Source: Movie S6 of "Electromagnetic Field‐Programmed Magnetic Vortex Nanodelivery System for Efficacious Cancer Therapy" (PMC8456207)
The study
The authors load the anticancer drug doxorubicin (DOX) onto magnetic vortex iron oxide nanorings (FVIOs, about 50 nm) and apply electromagnetic fields of different frequencies to study drug transport in tumours and cells.

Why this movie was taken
It examines DOX carried by nanorings coated with polyethylenimine lacking the heat-responsive IBAm group (DOX-FVIOs), a comparison for the heat-responsive carrier. Live adriamycin-resistant human breast cancer cells (MCF-7/ADR) were incubated with DOX-FVIOs (12.5 µg/mL DOX) for 12 h, washed, and exposed to a 360 kHz field. Red is the intrinsic fluorescence of DOX; blue is Hoechst, marking nuclei. Single panel, confocal microscopy. The supplement gives 2-12 min of exposure and the methods one image per minute; the file has 274 frames, so the time per frame is uncertain. No clock or scale bar is visible in the two frames checked. The carrier is identified from the file's caption; the frames are unlabelled.

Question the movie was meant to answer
Where is the DOX signal within the cells during field exposure, and does its location or intensity change over time?

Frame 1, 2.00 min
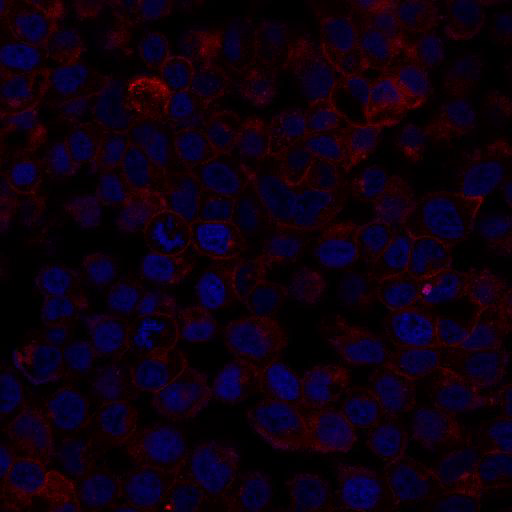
These breast cancer cells resist doxorubicin, a drug that must reach the nucleus to intercalate into DNA and block topoisomerase II. In other work, MCF-7/ADR cells keep it out largely with P-glycoprotein, a membrane pump that expels free drug. A nanoring can bypass the pump: its cationic polyethylenimine coat probably sticks to the cell surface and enters by endocytosis, holding the drug in vesicles until it is released. The alternating field makes the nanorings dissipate heat, so the test is whether that moves doxorubicin into nuclei when the coat lacks its heat-responsive group.

After 12 h of loading, at a label of 2 min into exposure, most drug is still outside the nuclei. Doxorubicin signal is weak, outlining cell margins and forming faint cytoplasmic puncta and perinuclear patches, as expected for surface-bound and endosomal carrier, while most nuclei show mainly Hoechst. Intercalation can quench doxorubicin, so a little nuclear drug could be missed. Loading is uneven: one cell is packed with bright puncta, and a compact body beside one nucleus carries both signals, possibly a condensed DNA fragment. Two rounded cells have condensed mitotic chromosomes, so some cells had entered division despite the drug.

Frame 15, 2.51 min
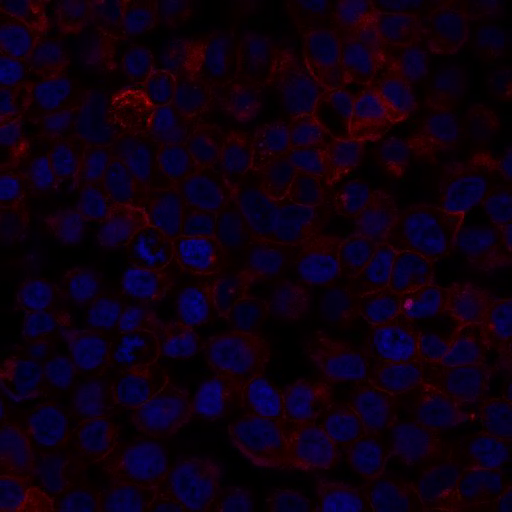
Doxorubicin has not moved into the nuclei over this interval. It still marks cell margins and cytoplasmic patches, while the nuclei remain mostly Hoechst. The field of cells shifts and the focal plane changes partway through, so brief changes in nuclear sharpness and drug brightness are not evidence of release. The refocusing does help in one way: it cuts the cells at another depth, and there too drug lies mainly outside the nuclei.

The heavily loaded cell now shows its drug as a bright, patchy shell around a darker interior. Its carrier therefore probably sits at the surface or in peripheral vesicles, though a different slice through the same cell could give this look without any transport. The two mitotic cells keep condensed chromosomes with no separation into daughter sets, and the apparent reshaping of their chromosomes follows the focus. Without the heat-responsive group, any field heating has probably freed too little drug to detect so far.

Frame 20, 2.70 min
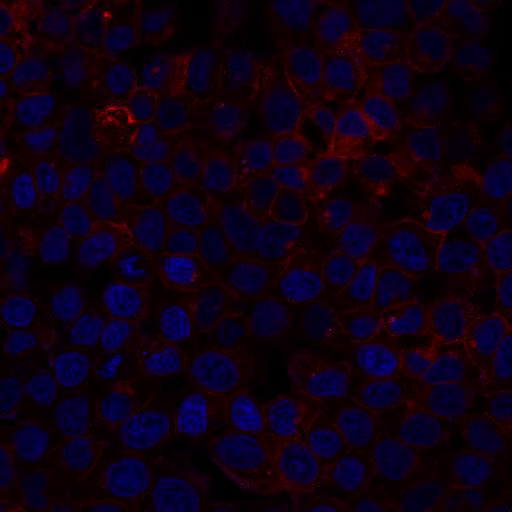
Doxorubicin is still held outside the nuclei, and this interval strengthens that reading. The last frame cuts the cell layer at a new depth, resolving chromatin and dark, probably nucleolar, gaps in many nuclei. Several nuclei that carried a faint doxorubicin haze now show nearly pure Hoechst, with drug confined to their cell margins and nearby puncta. That haze therefore probably came from membrane or cytoplasm above or below the nucleus, not from drug bound to DNA. Such abrupt clearing across many cells is a change of slice, not drug leaving nuclei.

The heavily loaded cell alternates between a filled, speckled disc and a hollow, broken rim as the plane shifts, as a shell of carrier at its surface or in peripheral vesicles would. The compact body carrying both signals shrinks to a faint spot, most simply by leaving the plane. One mitotic cell's chromosomes now look like a narrower bar, but neither mitotic cell shows chromosome separation.

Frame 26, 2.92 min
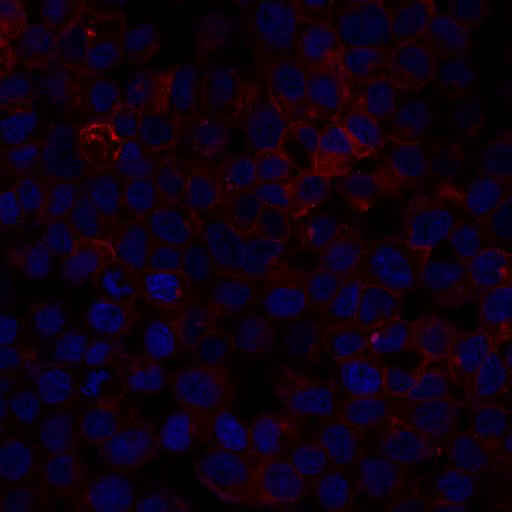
Doxorubicin remains at cell margins and in perinuclear puncta, with no sustained gain in nuclei. The cell layer passes through focus and back, so the fading and return of chromatin is a change of slice. The body carrying both signals beside one nucleus reappears brightly, supporting the view that it had only left the plane. The heavily loaded cell again goes from speckled disc to bright broken rim.

The mitotic cells offer a useful internal test. If they are past nuclear envelope breakdown, as their open, irregular chromosome clusters suggest, their DNA has no envelope shielding it from cytoplasmic drug. Yet their chromosomes show only Hoechst while faint doxorubicin traces the rounded cell edge, so free drug is probably scarce, although quenching could hide some. The narrower bar noted earlier was a partial slice: the same chromosomes now form a broader, ragged cluster, still unseparated. A neighbouring nucleus with coarse, bright chromatin may be in prophase, and keeps a drug-bearing spot at its edge.

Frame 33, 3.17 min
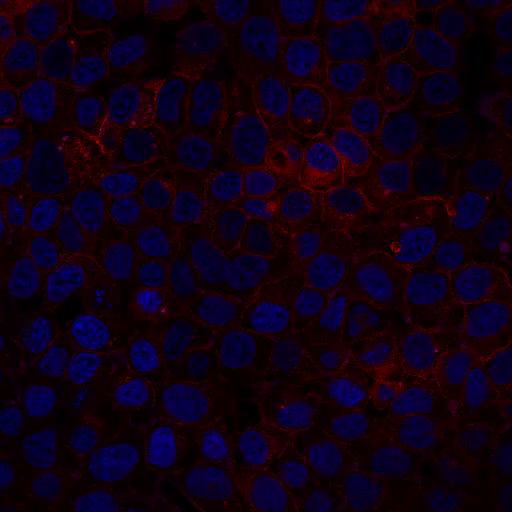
Doxorubicin stays outside the nuclei, even in a slice that should show it well. The plane moves away from most nuclei and then returns deeper, where chromatin and dark nucleolar gaps are crisp and drug forms thin lines between neighbours, with perinuclear puncta. The clearer margins therefore reflect depth, not new binding.

The same sweep reveals the mitotic cells' architecture. Their chromosomes stay sharp while neighbouring nuclei blur, then dwindle to fragments as those nuclei sharpen, so these cells have rounded up above the layer. In between, each set forms a ragged C around a clear centre, probably a prometaphase ring around the forming spindle, still without detectable drug. The suspected prophase nucleus also narrows with depth, keeping its drug spot at the edge.

The heavily loaded cell flattens into scattered speckles and a bright border strand, as if its underside were cut. It probably also sits high, so its apparent dimming is not evidence of release.

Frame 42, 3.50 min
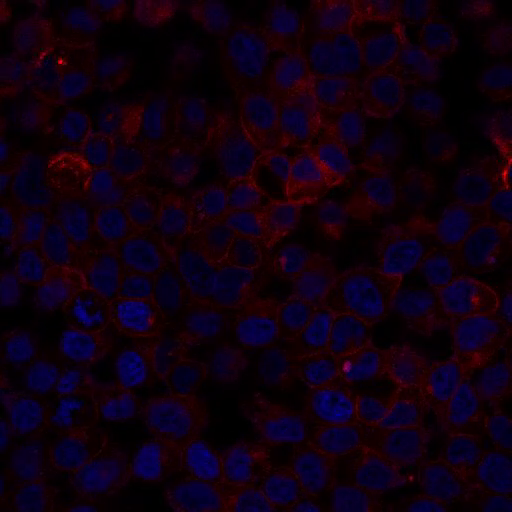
Doxorubicin still shows no lasting move into nuclei; a climb through the cell layer explains this interval. Both mitotic chromosome sets grow from fragments into ragged clusters, one an open C, as many neighbouring nuclei dim and dark gaps open between the tapering cell tops. This supports the rounded, raised position inferred earlier, and the chromosomes remain unseparated and free of detectable drug. The heavily loaded cell rebuilds from speckles into a disc with a bright rim, so its drug was not lost. The purplish haze over some fading nuclei probably comes from drug in the membrane and cytoplasm capping them.

The suspected prophase nucleus broadens and shows drug in a compact patch against one side. Another cell has a similar juxtanuclear patch, which probably marks late endosomes or lysosomes gathered near the centrosome, where endocytosed carrier often accumulates. A dark, drug-bordered cavity beside one nucleus also widens with height, and could be a vacuole or a space between cells.

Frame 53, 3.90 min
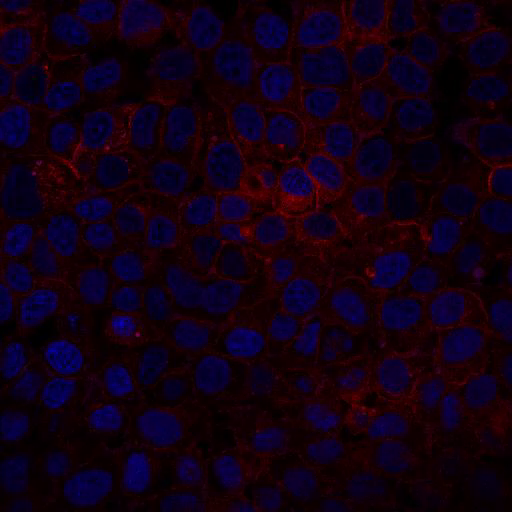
Doxorubicin remains outside the nuclei, and a deeper slice now tests the idea that drug-rich cytoplasm caps some of them. The cells spread toward their bases and close the gaps between their tops, while many hazy nuclei resolve into crisp Hoechst-stained chromatin. In the brightly loaded central cell, the nucleus loses most of its purplish cast and drug lies in a dense cytoplasmic crescent beside it, so the earlier overlap probably came mostly from drug above the DNA.

Both mitotic sets dwindle again to traces without visible separation; the lower one passes through a narrow bar, which could be a partial slice or a forming metaphase plate. The heavily loaded cell reverts to speckles and a border strand, and the body carrying both signals disappears, both consistent with depth rather than release. The dark cavity shrinks to a small hole enclosed by drug signal, slightly favouring a vacuole, although a space sealed between cell bases remains possible.

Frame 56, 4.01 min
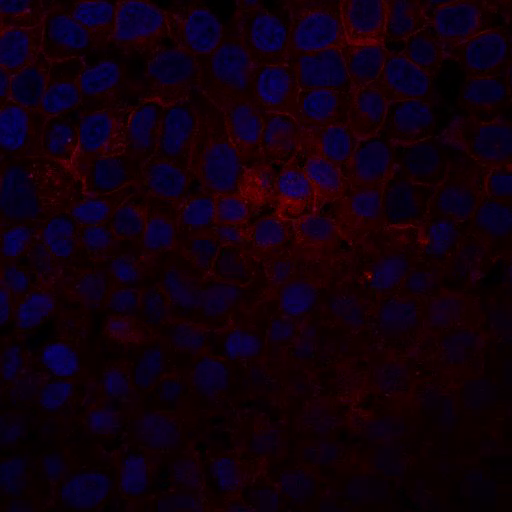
Doxorubicin still does not move into the nuclei; the slice sinks toward the cells' undersides. Across roughly the lower half of the layer Hoechst fades, mostly in the last step, while the drug signal there barely changes except in the farthest corner, where both weaken. Drug release would not dim a DNA dye, so the plane has probably dropped beneath those nuclei into drug-bearing basal cytoplasm, and a tilted layer makes it leave the cells first at that corner. Thin drug margins there give way to a diffuse film, as expected for basal membrane and cytoplasm.

The same descent clears a large, hazy nucleus to nearly pure Hoechst, while the suspected prophase nucleus shrinks to a dim patch within drug haze. Drug-rich cytoplasm thus probably lies both above and below nuclei. One juxtanuclear drug patch keeps bright puncta as its nucleus fades, marking a cytoplasmic store, probably endolysosomal.

The dark cavity closes beneath into speckled, drug-bearing cytoplasm, further favouring a vacuole, although cells meeting below a gap could look similar. The last mitotic traces disappear with depth.

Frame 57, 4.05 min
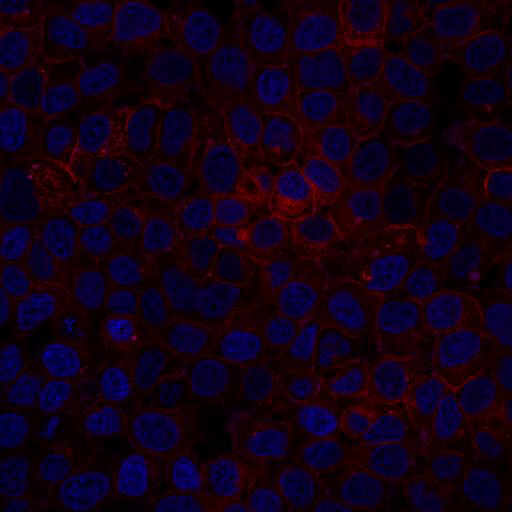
Doxorubicin is still outside the nuclei, and the part of the layer that had lost its nuclei from view recovers strong Hoechst in one step. The drug signal there changes little, except in the farthest corner, where it also rises. Hoechst was not lost: neither bleaching nor drug release would restore crisp chromatin, dark nucleolar gaps and sharp cell margins so abruptly. This supports the earlier view that the slice had slipped below those nuclei, through cytoplasm that carries drug. The recovered nuclei show mainly Hoechst, so a region that could not be assessed now gives the same answer as the rest.

Traces of both mitotic chromosome sets reappear, and the suspected prophase nucleus regains coarse, bright chromatin with a drug spot at its edge, as expected for a higher slice. The dark cavity reopens inside a ring of drug-bearing cytoplasm, keeping a vacuole the favoured reading. Beside another nucleus, the juxtanuclear drug patch resolves into a small hooked cluster, probably endolysosomes still retaining carrier.

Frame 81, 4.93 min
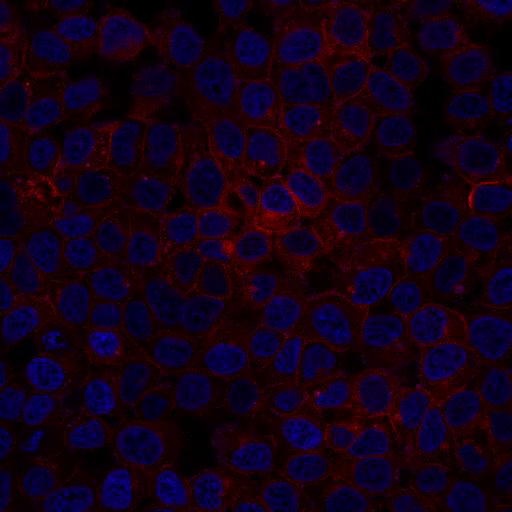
Doxorubicin shows no lasting entry into nuclei, but it is becoming more widespread in the cytoplasm. Around nuclei its signal now averages about 40% above the first view, filling cell bodies that earlier showed mainly thin margins. Over this interval it rises about 7% in closely matched slices while nuclear Hoechst stays level, so depth is not the whole cause. Slow release from carrier into cytosol is possible; so are continued uptake and imaging drift.

One large nucleus near the edge goes from nearly pure Hoechst to mostly drug signal in the highest slices, then partly recovers its Hoechst as the plane drops. Its present purplish cast is thus probably a cap of drug-bearing cytoplasm and membrane, not newly intercalated drug. The heavily loaded cell similarly fills into a bright disc and returns to a broken strand.

High slices show both mitotic chromosome sets as ragged clusters, unseparated and with less drug signal than their cytoplasm. Prometaphase commonly lasts longer than these few labelled minutes, so this does not demonstrate arrest. The dark cavity widens again, with its displaced nucleus inside the same drug-lined margin, as in a cell with a large vacuole.

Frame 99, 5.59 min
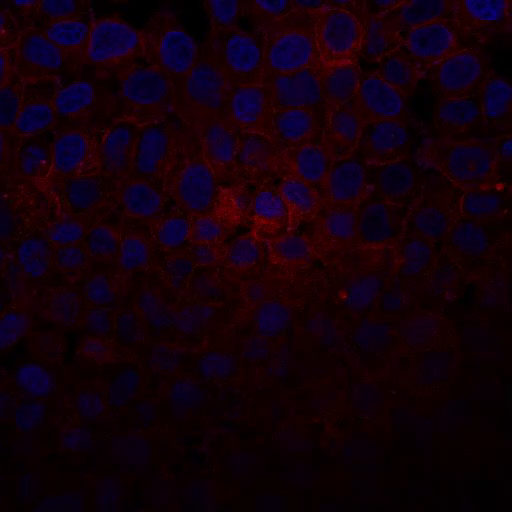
Doxorubicin still does not accumulate in nuclei. The slice climbs and drops through the cells twice, then sinks so low over the last few steps that about half the layer loses most of its Hoechst. Drug fades clearly only in the lowest part, and elsewhere it stays as a diffuse cytoplasmic film without nuclei. The plane is thus beneath many nuclei and beyond the cells at one edge of the tilted layer, and nuclear drug there cannot be judged now. Where nuclei remain in plane, most show mainly Hoechst. The large edge nucleus, mostly drug signal in high slices, is now nearly pure Hoechst with a thin drug border, supporting a drug-rich cap.

The sweeps also place the carrier stores at different heights. One juxtanuclear patch and the body carrying both signals brighten in both high slices, whereas a punctum beside another nucleus stays bright as that nucleus fades, so it extends toward the cell base. Drug-bearing vesicles probably surround nuclei at several depths without releasing detectable drug into them.

Both mitotic sets return in high slices, still unseparated. The dark cavity closes again onto a speckled, drug-bearing floor, as a vacuole would.

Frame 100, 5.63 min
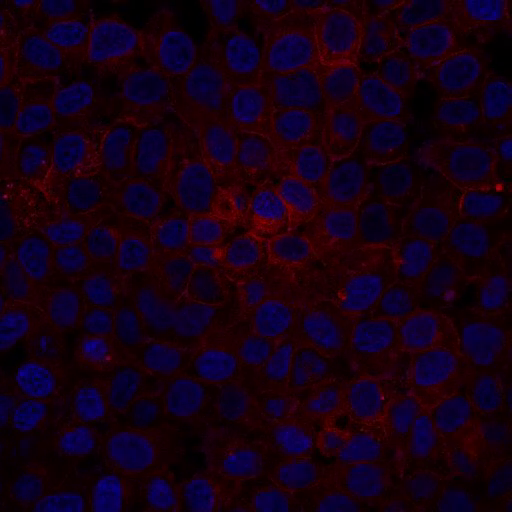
Doxorubicin is still outside the nuclei, and the half of the layer that could not be judged now agrees. There, Hoechst returns several-fold in one step and drug recovers most in the lowest part, while cells in the opposite half barely change, as expected for a slice rising back into a tilted layer. The recovered nuclei show mainly Hoechst with dark, probably nucleolar, gaps, and drug lines their margins and fills their cytoplasm. Two nuclei elsewhere lose a central drug haze as their Hoechst sharpens, so drug-rich cytoplasm probably lies beneath them too.

The low-lying punctum stays beside its nucleus throughout, probably an endolysosomal store that still retains carrier. Beside the brightly loaded central cell, the speckled drug patch that floors the dark cavity resolves into a ring around a small dark core, so the slice is just entering the cavity again. Traces of both mitotic chromosome sets return, too partial to show progress.

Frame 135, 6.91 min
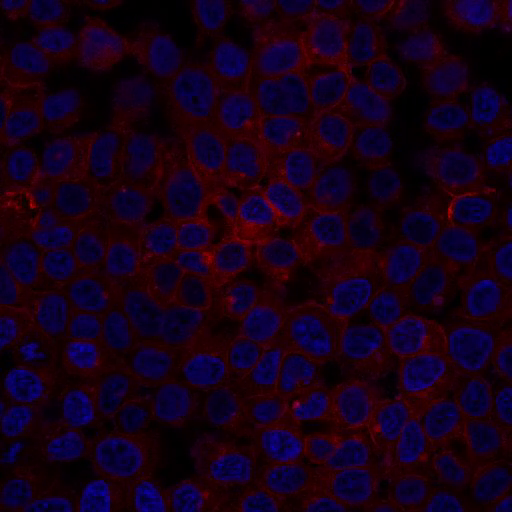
Doxorubicin still shows no lasting entry into nuclei, yet its cytoplasmic haze keeps growing. Perinuclear signal is now about two-thirds above the first view; nuclear Hoechst has risen only about a tenth, so a change common to both dyes explains little of it. In matched slices over this interval the dim cytoplasm gains about 12% while the brightest margins and stores gain about 3%, unlike a uniform gain in brightness. Drug may be spreading through the cytosol, though without a field-free control this remains a guess.

The slice climbs and drops twice, then ends high. One nucleus repeatedly shows a central drug haze in low slices but becomes heart-shaped in high ones, with drug in its notch, so drug-bearing cytoplasm probably folds into its underside. Another curves around a juxtanuclear patch, as nuclei often do around the centrosome and its clustered endolysosomes.

The low-lying punctum dims in each high slice and returns below, while the body carrying both signals does the reverse. Both mitotic sets reappear as ragged, unseparated clusters. The cavity beside the central cell opens wide again, still inside one drug-lined margin with its nucleus, which favours a vacuole over an intercellular gap.

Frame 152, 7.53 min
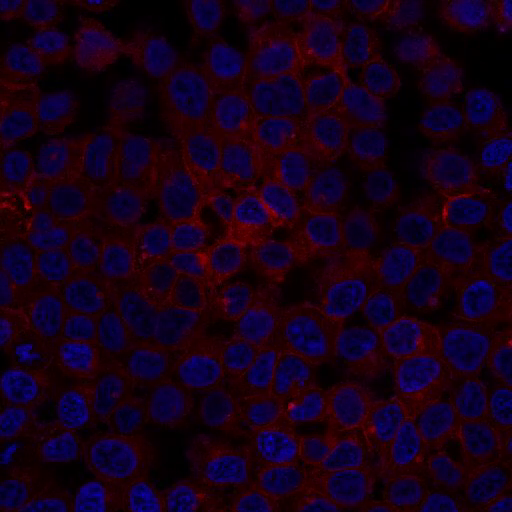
Doxorubicin stays outside the nuclei, and this interval allows a fair before-and-after comparison. The slice climbs to the cell tops, sinks low, then ends close to its starting depth. There, the same cell margins, juxtanuclear patches and heavily loaded cell's broken rim return, perinuclear drug is within about 2%, and nuclei remain mainly Hoechst. The cytoplasmic rise is therefore gradual, with no burst over these seconds, but the cytoplasm stays about two-thirds brighter than at the first view, so slow release is not excluded.

The extremes show drug both above and below DNA. Near the top, one cell's juxtanuclear patch broadens over its fading nucleus, and the body carrying both signals brightens. Near the base, a small nucleus gives way to a drug-bright ring around a dim core, probably its underlying cytoplasm. The faint central spot in another nucleus is present at both matched times, favouring a fixed fold or overlying store over progressive drug entry.

Both mitotic chromosome sets also return unseparated, with less drug signal than the cytoplasm around them.

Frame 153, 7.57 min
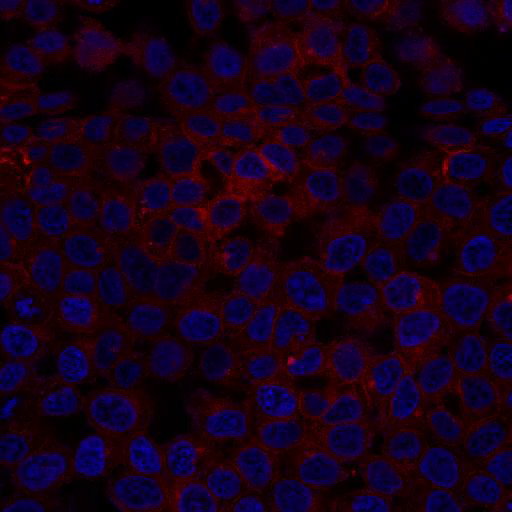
Doxorubicin stays where it was, outside the nuclei, and the cells themselves do not visibly change. A band of nuclei across the upper layer looks suddenly flattened, but this is not nuclear shrinkage or cell compression: cells above it stay put while all those below shift together with their shapes intact, as expected if the sample moved during one scan. The heavily loaded cell's shortened outline falls in the same band, so it does not indicate carrier loss.

Depth barely changes, so cells below the band can be compared directly. They keep the same thin drug margins, juxtanuclear patches, notched nucleus with its drug spot, and body carrying both signals, at similar brightness. Both mitotic chromosome sets remain unseparated, with less drug signal than their cytoplasm. The shift also brings back, along the lower edge, cells that had drifted out of view since the first minutes. Their nuclei still show mainly Hoechst with drug around them, so they are largely a second look at known cells rather than a fresh sample.

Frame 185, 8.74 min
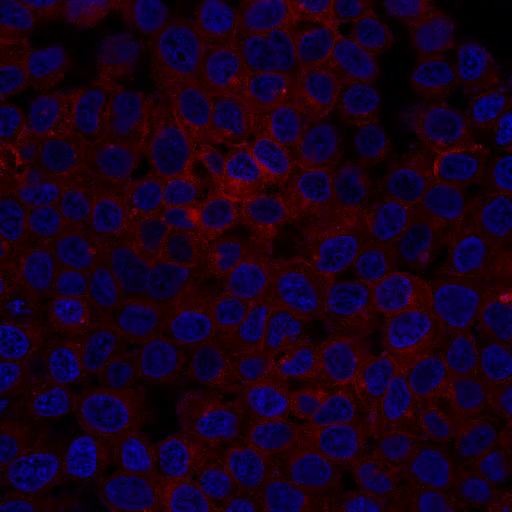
Doxorubicin still stays outside the nuclei while its cytoplasmic haze creeps upward, about 4% in matched slices over this interval. Perinuclear signal is now about 1.8 times the first view. Nuclear Hoechst has also begun to climb, to about a quarter above its starting level, so a shared cause such as dye uptake or imaging drift may contribute to the later part of the rise. Nuclei gain no drug relative to their cytoplasm.

The nuclei that looked flattened are round or oval again by the next view, with the same neighbours, confirming that sample motion rather than shrinkage had compressed them. The slice then moves over a modest range, with one brief low dip in which nuclei toward the lower corner fade and recover.

The early descent also repeats the cap test. The cell next to the bright crescent starts as a drug-rich, purplish haze, then resolves into Hoechst-stained chromatin with drug around it. The body carrying both signals fades to a trace and the visible mitotic chromosomes shrink, as both do in lower slices. A bright punctum appears beside one upper nucleus, and the suspected prophase nucleus keeps its edge spot. Such puncta are probably endolysosomal stores still retaining carrier.

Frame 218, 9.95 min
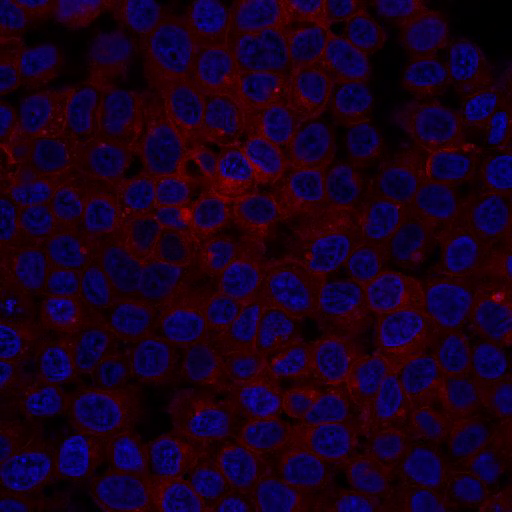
Doxorubicin still shows no lasting entry into nuclei, and reversals with depth argue against binding to DNA. The slice climbs three times, dips low twice, then ends near its starting depth, where drug margins, the crescent and juxtanuclear patches return around mainly Hoechst-stained nuclei. The cytoplasm between them keeps brightening slowly: diffuse drug is up another 3 to 5% in matched slices and is now nearly twice the first view, while the fine lines and puncta standing above it have not faded. The haze is therefore added to the stores rather than visibly drained from them.

Neighbouring cells hold their nuclei at different heights, as crowded cells often do. One nucleus turns into a purplish haze in every high slice, as gaps open nearby, yet regains chromatin detail and dark, probably nucleolar, gaps below. Cells toward the lower corner do the opposite, losing Hoechst in each low slice and recovering it.

A drug punctum beside a lower central nucleus brightens in each high slice and then dims, probably marking a high-lying endolysosomal store. At the lower corner, high slices reveal a third compact, ragged chromosome cluster, probably another raised mitotic cell, while the suspected prophase nucleus shows no visible progression.

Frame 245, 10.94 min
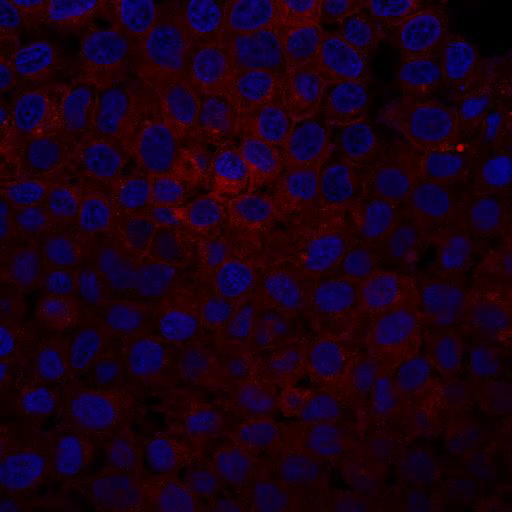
Doxorubicin still does not enter the nuclei in any lasting way. The cells hold nearly the same pattern for about half a minute, then the slice climbs to their tops and drops close to their bases. In its last few steps Hoechst fades strongly toward the lower corner while the drug signal falls by less than a tenth. The plane has therefore passed beneath those nuclei but remains in drug-bearing cytoplasm, and nuclear drug there cannot be judged now. Higher in the same layer, two hazy, purplish nuclei resolve into clear Hoechst with drug around them, again fitting a cytoplasmic cap.

The notched nucleus now breaks into Hoechst-stained lobes with drug spots between them. This could suggest apoptotic fragmentation, but it was a single notched nucleus in the higher slices moments earlier, so drug-bearing cytoplasm folding into its underside is likelier. The nucleus beside a bright juxtanuclear patch is indented by that patch near the top and hazy near the base, so cytoplasm probably underlies it too.

A compact drug punctum sharpens low in the layer beside the fading crescent, probably a basal endolysosomal store or surface-bound carrier.

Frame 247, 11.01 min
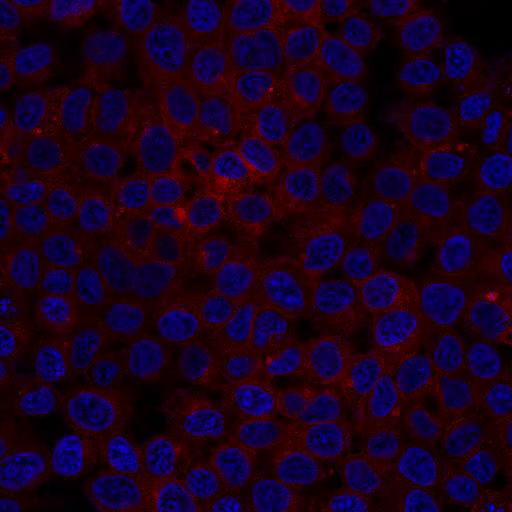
Doxorubicin remains outside the nuclei, and the lower-corner cells that could not be judged now give that answer again. The slice rises through the layer: their Hoechst returns in the first step and chromatin texture sharpens in the second, with drug in the cytoplasm, margins and juxtanuclear spots around them. Gaps open between neighbouring cells as their tops taper, and one upper-layer nucleus fades together with the drug around it, so that cell probably sits lower than its neighbours.

The rise also tests the possible apoptotic fragments. Those Hoechst-stained lobes rejoin within two steps as one indented nucleus, which fits a nucleus cut through its folded underside and argues strongly against fragmentation.

Carrier stores trade places with depth: the bright low punctum breaks into faint specks, while a punctum appears beside an upper nucleus and the body carrying both signals brightens. Bright Hoechst fragments reappear at two edges of the field. One is the upper of the two first mitotic cells; the other is the third condensed cluster at the lower corner, while the second original mitotic cell has drifted out of view. All are too partial to show progress.

